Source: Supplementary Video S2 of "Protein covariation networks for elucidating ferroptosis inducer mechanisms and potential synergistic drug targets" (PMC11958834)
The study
The authors screened a compound library for inducers of ferroptosis, an iron-dependent form of cell death involving lipid peroxidation. They study how one hit, AX-53802, acts on cultured human cells, using live imaging and immunostained microscopy images.

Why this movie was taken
It is the negative control, without AX-53802, for a matching movie of treated cells. The cells are most likely HEK293, the line used for most of the study, but the video description does not name the line. They were prestained with MT-1 (red), a probe of mitochondrial membrane potential, and kept in medium containing SYTOX Green (green), a dye that enters cells whose plasma membrane is no longer intact. The colours lie over a grey image showing cell outlines. Single panel; the printed clock runs from 0:00 to 18:00, read as hours:minutes, over 73 frames (about 15 min apart if evenly spaced). No scale is given.

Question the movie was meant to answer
Without the compound, what happens to cell shape, mitochondrial membrane potential and cell survival over the recording?

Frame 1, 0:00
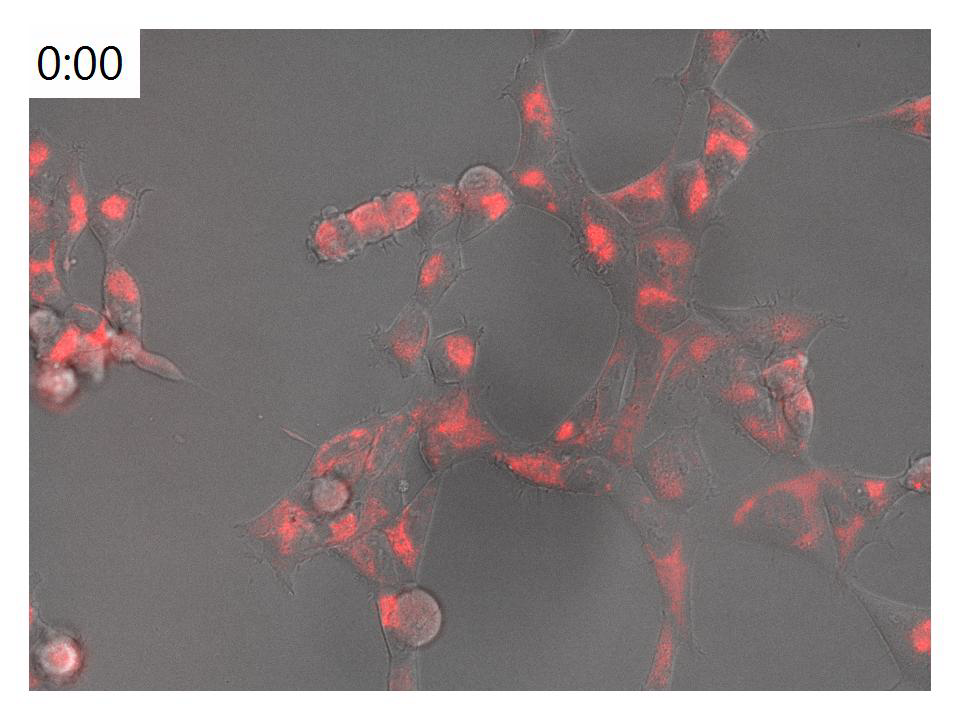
These are adherent human cells, probably HEK293, growing without the ferroptosis inducer. Their survival depends on two barriers. Respiration pumps protons across the inner mitochondrial membrane, and the resulting voltage draws in the cationic probe MT-1. The plasma membrane keeps SYTOX Green away from nucleic acids. Ferroptosis would oxidise membrane lipids until the plasma membrane fails, so this control asks whether both barriers hold when only culture, dye loading and imaging act on the cells.

At the start both appear intact. Nearly every cell holds MT-1 in bright cytoplasmic patches, often heaped to one side of a dimmer area that is probably the nucleus, so the mitochondria are polarised. No cell shows SYTOX signal. Most cells are spread or spindle-shaped and joined into branching cords around bare substrate, with fine spikes at their free edges that are either filopodia or retraction fibres. The culture is subconfluent, leaving room to migrate and divide.

A few cells are round and smooth, with MT-1 spread faintly through them. They exclude SYTOX, so they are not lysed; they are probably entering mitosis, though loosely attached or stressed cells could look alike. Because the probe was loaded beforehand, later dimming could reflect dilution by division, leakage or bleaching as well as depolarisation.

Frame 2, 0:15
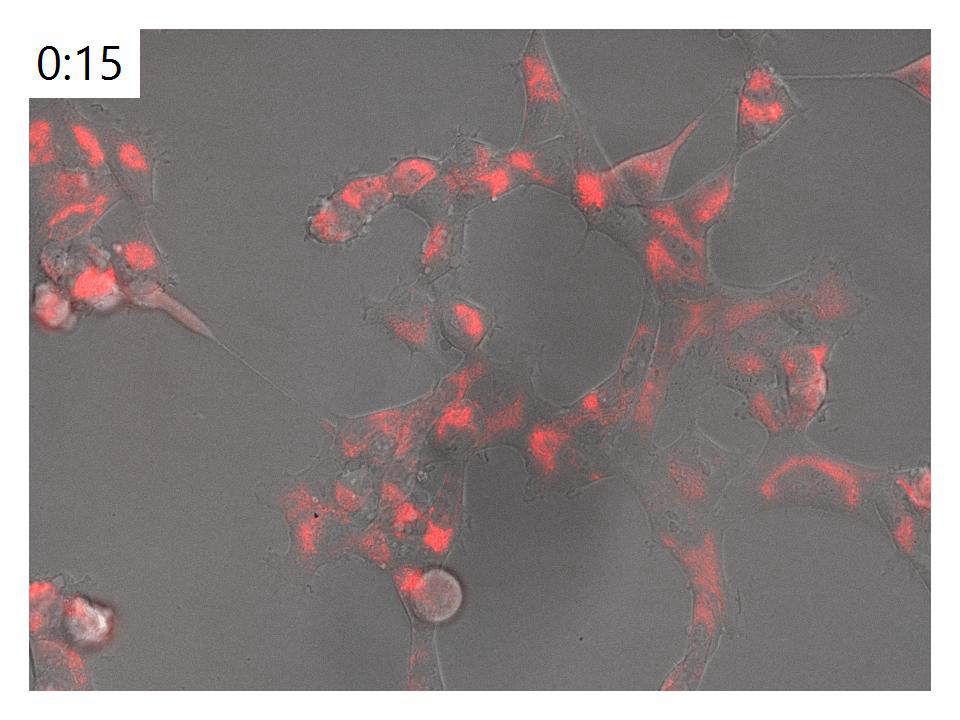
The culture is remodelling through its actin cytoskeleton and adhesions while both barriers hold: SYTOX still enters no cell, and nearly all cells keep bright MT-1 patches. The whole field has shifted, so only movement relative to neighbours counts. A thin lamella has spread into the lower part of the central gap, probably by actin polymerising against the membrane. On the upper right, a cell has drawn away from the cord but remains tethered by narrow strands, and a neighbour now tapers into a long process. The tapering cell of the outlying cluster has also stretched toward the main colony along a fine thread. That thread was already faintly present at 0:00, with a short MT-1-bearing stub at the colony end, so it is an existing link between the two groups that is now easier to see, not a new protrusion.

The smooth round cell on the upper cord is gone, leaving flat, spiky-edged cells there. It may have respread, perhaps after division, or detached, but no cleavage was caught. The large round cell below the colony remains round and SYTOX-free.

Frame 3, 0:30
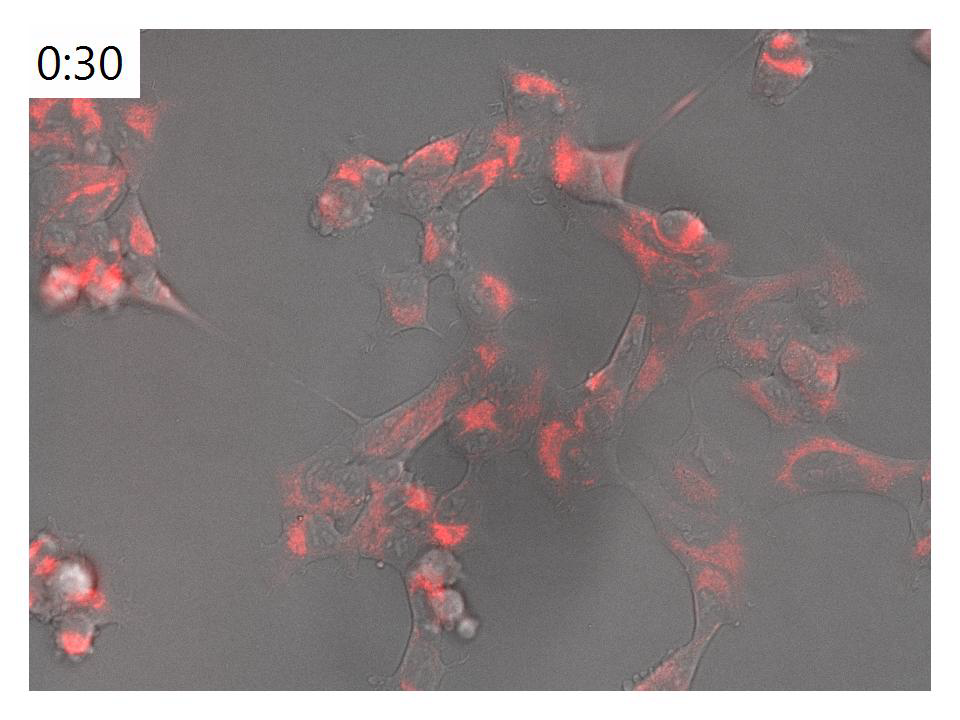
The cells are pulling on and releasing their contacts while both barriers hold: none takes up SYTOX, and MT-1 stays concentrated in most cells. On the upper right, the cell moving away from the cord has lost one of its two strands. The cord cell that strand reached now bulges into a dome with its MT-1 pushed to one side, probably because actomyosin tension rounded it once adhesion gave way; entry into mitosis is an alternative. The other strand persists, with a swelling that carries MT-1, so cytoplasm and probably mitochondria extend into it. Its parent cell has drawn into a taut, concave-sided shape.

The large round cell below the colony has given way to a lobed group with a small bleb and MT-1 between the lobes. This could be division with polar blebbing or early apoptotic blebbing; SYTOX exclusion rules out neither.

The thread from the outlying cluster now shows a forked foot on a colony cell, so it probably bridges both groups.

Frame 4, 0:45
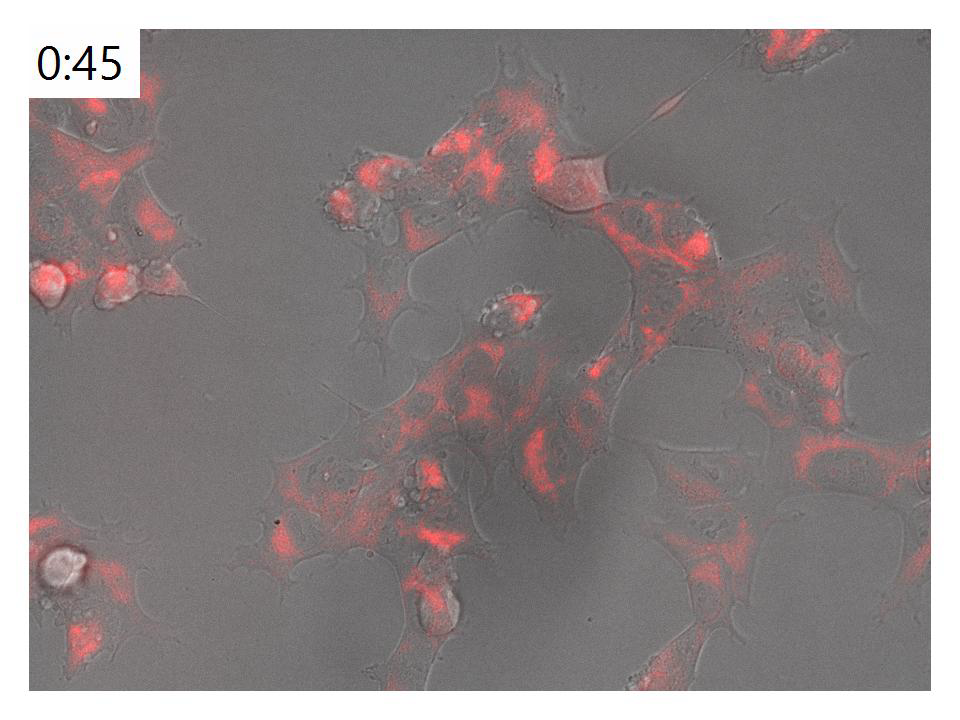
Cells are still breaking and remaking contacts, and both barriers hold: SYTOX labels none of them, and MT-1 remains concentrated in most. The cell that joined the left arm to the lower colony has contracted into a compact body within the central gap. Small blebs line its edge, probably where actomyosin pressure pushes membrane off the cortex; sharper focus may exaggerate them. Its bright MT-1 argues against bioenergetic collapse, but early apoptosis remains possible.

The domed cord cell has flattened among its neighbours without a visible cleavage, favouring reversible rounding over mitosis. Below the colony, the lobed group is now a smoother oval without its prominent bleb, which weakens the apoptotic reading but does not prove division.

The thread to the outlying cluster is visible only as short stubs at each end, and its tapering cell has shortened, so the bridge has probably snapped and recoiled. The upper-right tether persists with its MT-1-bearing swelling, while the cord cell anchoring it has become fuller and less concave, suggesting lower tension.

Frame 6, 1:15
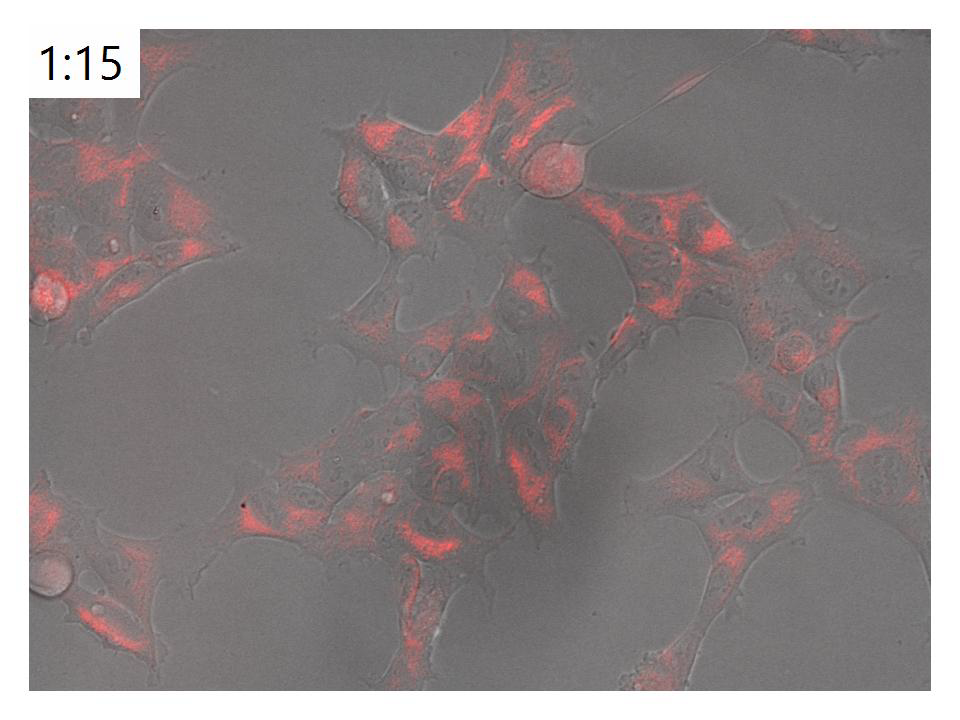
Cells that had contracted and blebbed are spreading again, and SYTOX still enters none of them. The compact cell in the central gap first stretched, sending a thin process toward the upper cord, then flattened against the colony with a spiky free edge and concentrated MT-1. This recovery argues strongly against apoptosis; its blebs were more likely transient pressure bulges that the actin cortex rebuilt and pulled back. The knobbly cells at the cord's left end have also smoothed and flattened, as has one of the round cells in the left-hand cluster. The oval below the colony has elongated into a column, so it was probably a cell or daughter pair readhering.

The cord cell anchoring the tether has gone the other way, becoming almost spherical with MT-1 spread throughout. Rounding with dispersed mitochondria suits mitotic entry, but no chromosomes or cleavage are visible, and adhesion loss remains possible. Its tether persists, as retraction fibres do in other rounded cells. The left arm now reaches the lower colony, restoring contact there.

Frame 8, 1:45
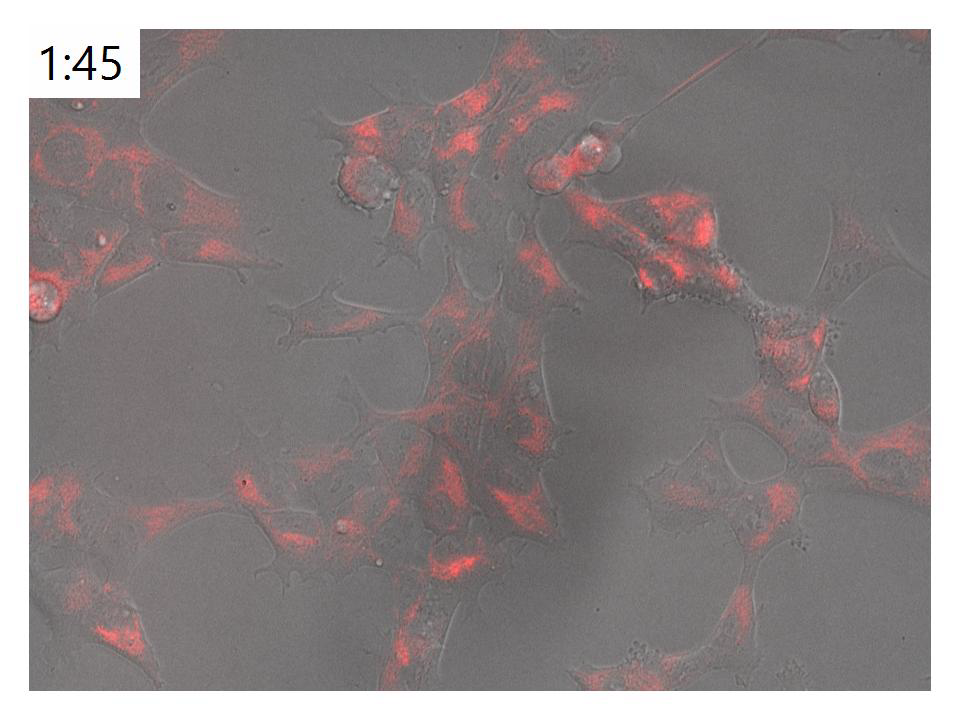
The tethered round cell is now dividing. It stayed spherical at first, then furrowed into two lobes joined by a waist, most likely because a RhoA-driven actomyosin ring is constricting its equator. MT-1 is concentrated around the waist, so polarised mitochondria remain in both halves. Blebs on the outer lobe suit polar pressure release during cytokinesis, though abscission and chromosome separation are not visible. The tether holds, its MT-1 swelling drawn into a thin streak.

Elsewhere cells exchange old contacts for new ones. The strand linking the right-hand cord to the central colony snapped and recoiled into a bright, blebbing stub, then was taken into a compacted cord group whose edge is now beaded with blebs. The left arm let go of the upper cord by 1:30, while a central colony cell spread up to meet that cord. The cord's left-end cell has rounded and blebbed again, so its flattening did not last. In contrast, the round cell in the lower-left cluster has flattened, and a neighbour now bridges to the main colony. No cell takes up SYTOX. MT-1 averaged over the cells is about 30% below its 0:00 level although patches persist; flattening, dye leakage, bleaching or a modest loss of potential could each contribute.

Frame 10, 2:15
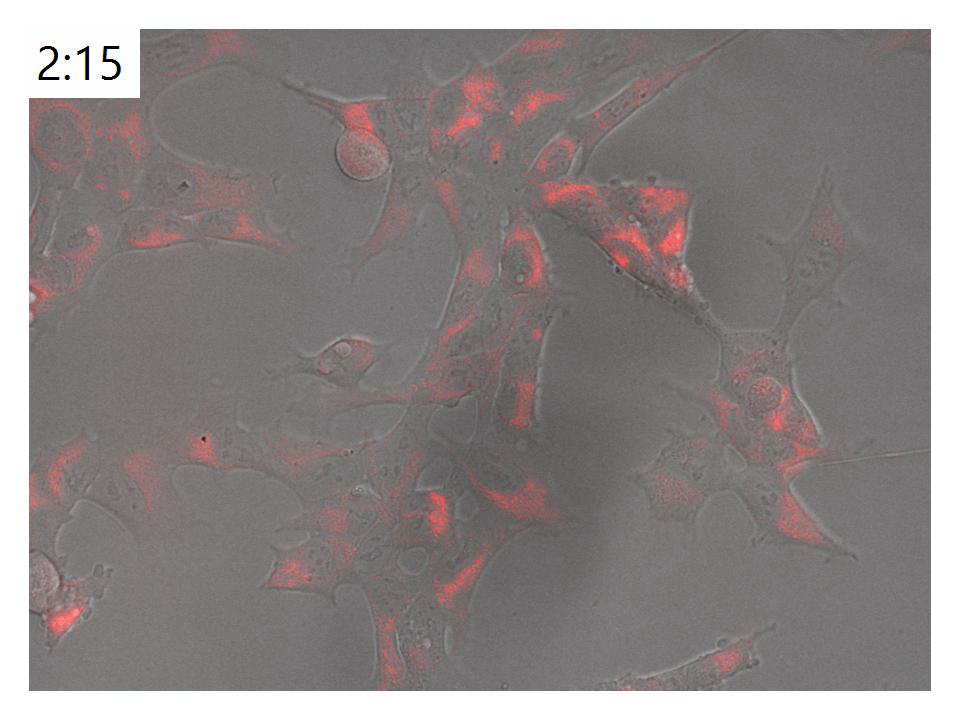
The division has finished well enough for both daughters to readhere. The two lobes separated and flattened within half an hour: one is now a small oval cell against the cord, with MT-1 around a dim, probably nuclear area, and its sister has stretched along the tether's line. The tether probably served as a retraction fibre, giving that daughter an adhesive track to respread on. Both keep MT-1, so they inherited polarised mitochondria; abscission itself is not resolved.

The blebbing cell at the cord's left end first smoothed, then became a sphere with diffuse MT-1. That argues against progressive apoptotic blebbing and suits mitotic entry, though no chromosomes are visible.

Tension still reshapes the network. The compacted cord group is now a taut wedge with fewer blebs, joined by a strap to right-hand cells that have respread. The outlying right-hand cell withdrew to a thread, and the link to the bottom group broke. The lone spindle cell has shortened around round inclusions with fainter MT-1, possibly stress. SYTOX still enters no cell.

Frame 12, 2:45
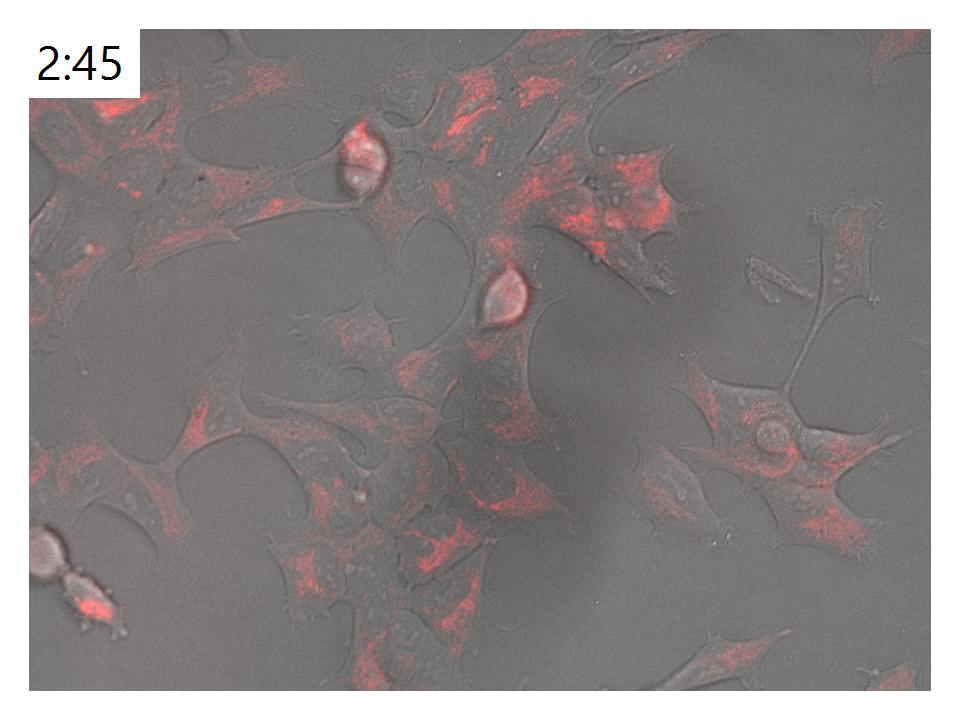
Two cells in the cord network are probably passing through mitosis while their neighbours trade broken contacts for new ones. The sphere at the upper cord's left end stayed smooth, then became an oval crossed by a dark line. This may be a new cleavage plane, but the MT-1-rich neighbour capping it could also create that boundary. In the central column, a cell with MT-1 curved around its nucleus rounded within 15 minutes, then became lemon-shaped with MT-1 throughout. That suits mitotic entry, though simple adhesion loss is possible. Lower focus makes the round cells look bright and dark-rimmed, so their glare is not SYTOX uptake.

The strap between wedge and right-hand group snapped into a blebbing stub, and the wedge then spread spiky protrusions, suggesting released tension. Meanwhile the left-hand cells extended a process to the upper cord, forming a new bridge. The lone cell rounded further, then flattened with spiky edges, which weakens my earlier stress reading. SYTOX enters no cell. Most cells retain MT-1, but its level per cell area is now only about half that at 0:00, so bleaching, leakage, flattening or a modest loss of potential has reduced it across the field.

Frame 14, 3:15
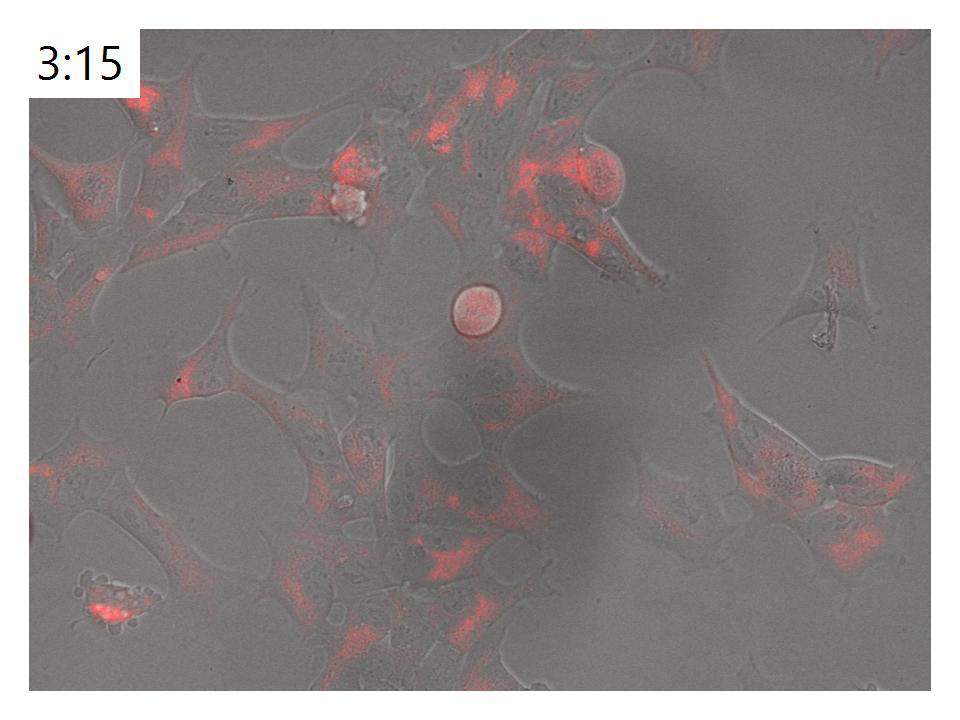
The cell at the upper cord's left end has probably completed cleavage: the dark line became a cleft between two lobes, then two distinct cells. This favours a true division plane, although the MT-1-rich neighbour still overlaps the upper half. The lower cell has become covered in blebs, while the upper one is flattening with concentrated MT-1. Blebbing so soon after separation suits a cortex still settling after cytokinesis.

The central-column cell has passed from lemon to oval to near-perfect sphere, with MT-1 throughout, as cortical tension and swelling would produce in mitosis. A faint diagonal streak inside might be a chromosome plate, but it is too weak to trust. A wedge cell has now rounded too, doming outward as its spikes withdrew.

The outlying right-hand cell lost its thread and respread into a triangle, so release did not harm it. The lower-left cell has blebbed more over 30 minutes; early apoptosis is possible, but its MT-1 stays bright. SYTOX enters no cell, and the softer MT-1 texture probably reflects shifted focus.

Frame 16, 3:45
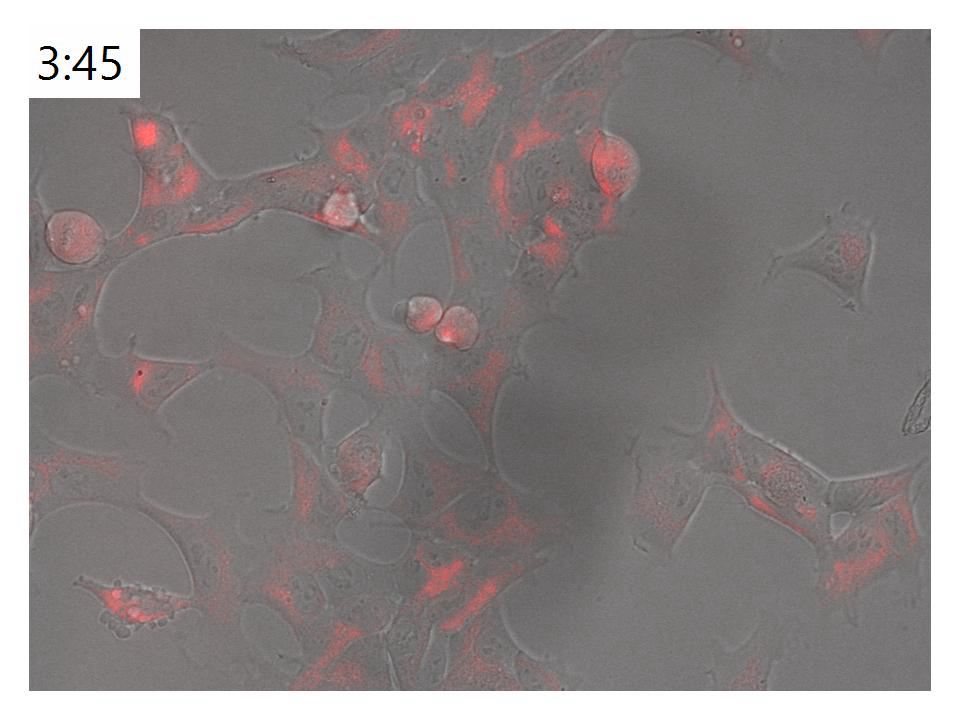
The central-column cell has divided, confirming that its earlier rounding was mitotic. It remained a single sphere for the first 15 minutes, then split into two nearly equal round lobes within the next 15, as expected when an actomyosin ring closes quickly after a longer wait for chromosome alignment. MT-1 is in both lobes, so each received polarised mitochondria; a bleb on one outer pole probably vents cortical pressure. Abscission is not resolved.

A spread cell at the left has meanwhile drawn into a sphere, with MT-1 dispersed around a granular centre. This is probably another mitotic entry, but no chromosome plate is clear. At the upper cord, one presumed daughter has flattened while its sister still blebs, less prominently. The wedge pulled in its long tip, but its domed cell remains only partly rounded.

The lower-left blebbing cell has stretched out tapered processes and keeps MT-1, which weakens the apoptotic reading. No cell shows clear SYTOX entry.

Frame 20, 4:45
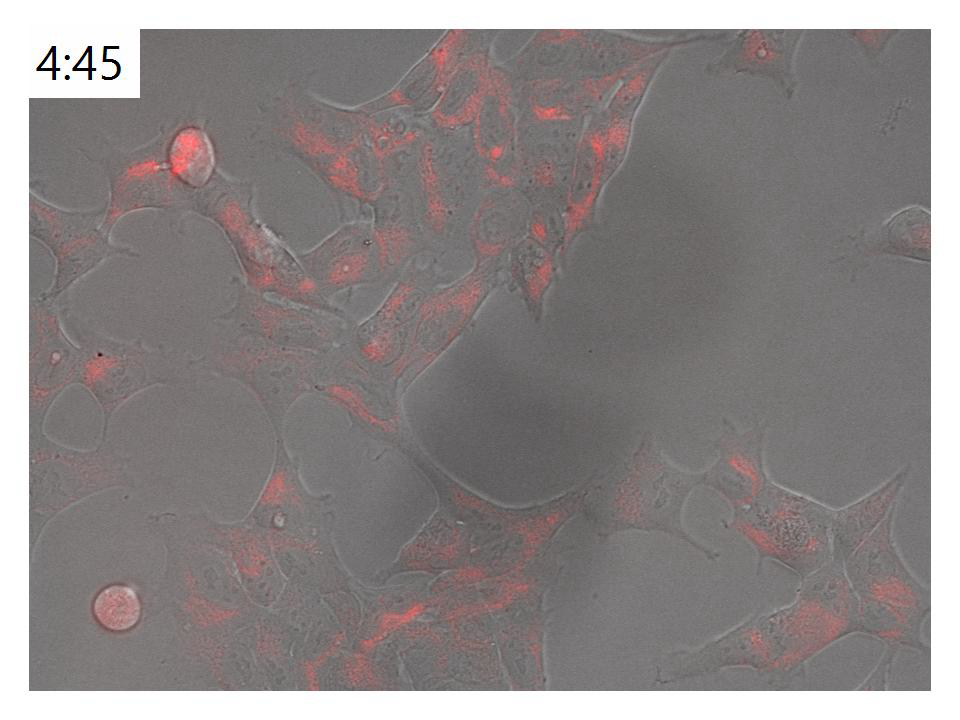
Rounding and respreading dominate this hour, and several cells complete mitosis. The sphere at the left split into two blebbing lobes within 15 minutes, confirming mitosis, and flat, spiky-edged cells then filled that area. The central-column daughters stayed round for about half an hour before flattening one after the other; both retain MT-1. The wedge's domed cell became two blebbing lobes, then elongated bodies along a smoothed edge, so it probably divided too. On the upper cord, the slower daughter lost its blebs and finally flattened.

New cells are rounding as these respread. The blebbing lower-left cell appears to have become a smooth sphere with MT-1 throughout; this suits mitotic entry, but detachment remains possible. An MT-1-rich cell at the cord's left end has also rounded. A central cell rounded, then vanished from its site as the broad column there thinned to a strand; it may have respread or detached. SYTOX enters no visible cell.

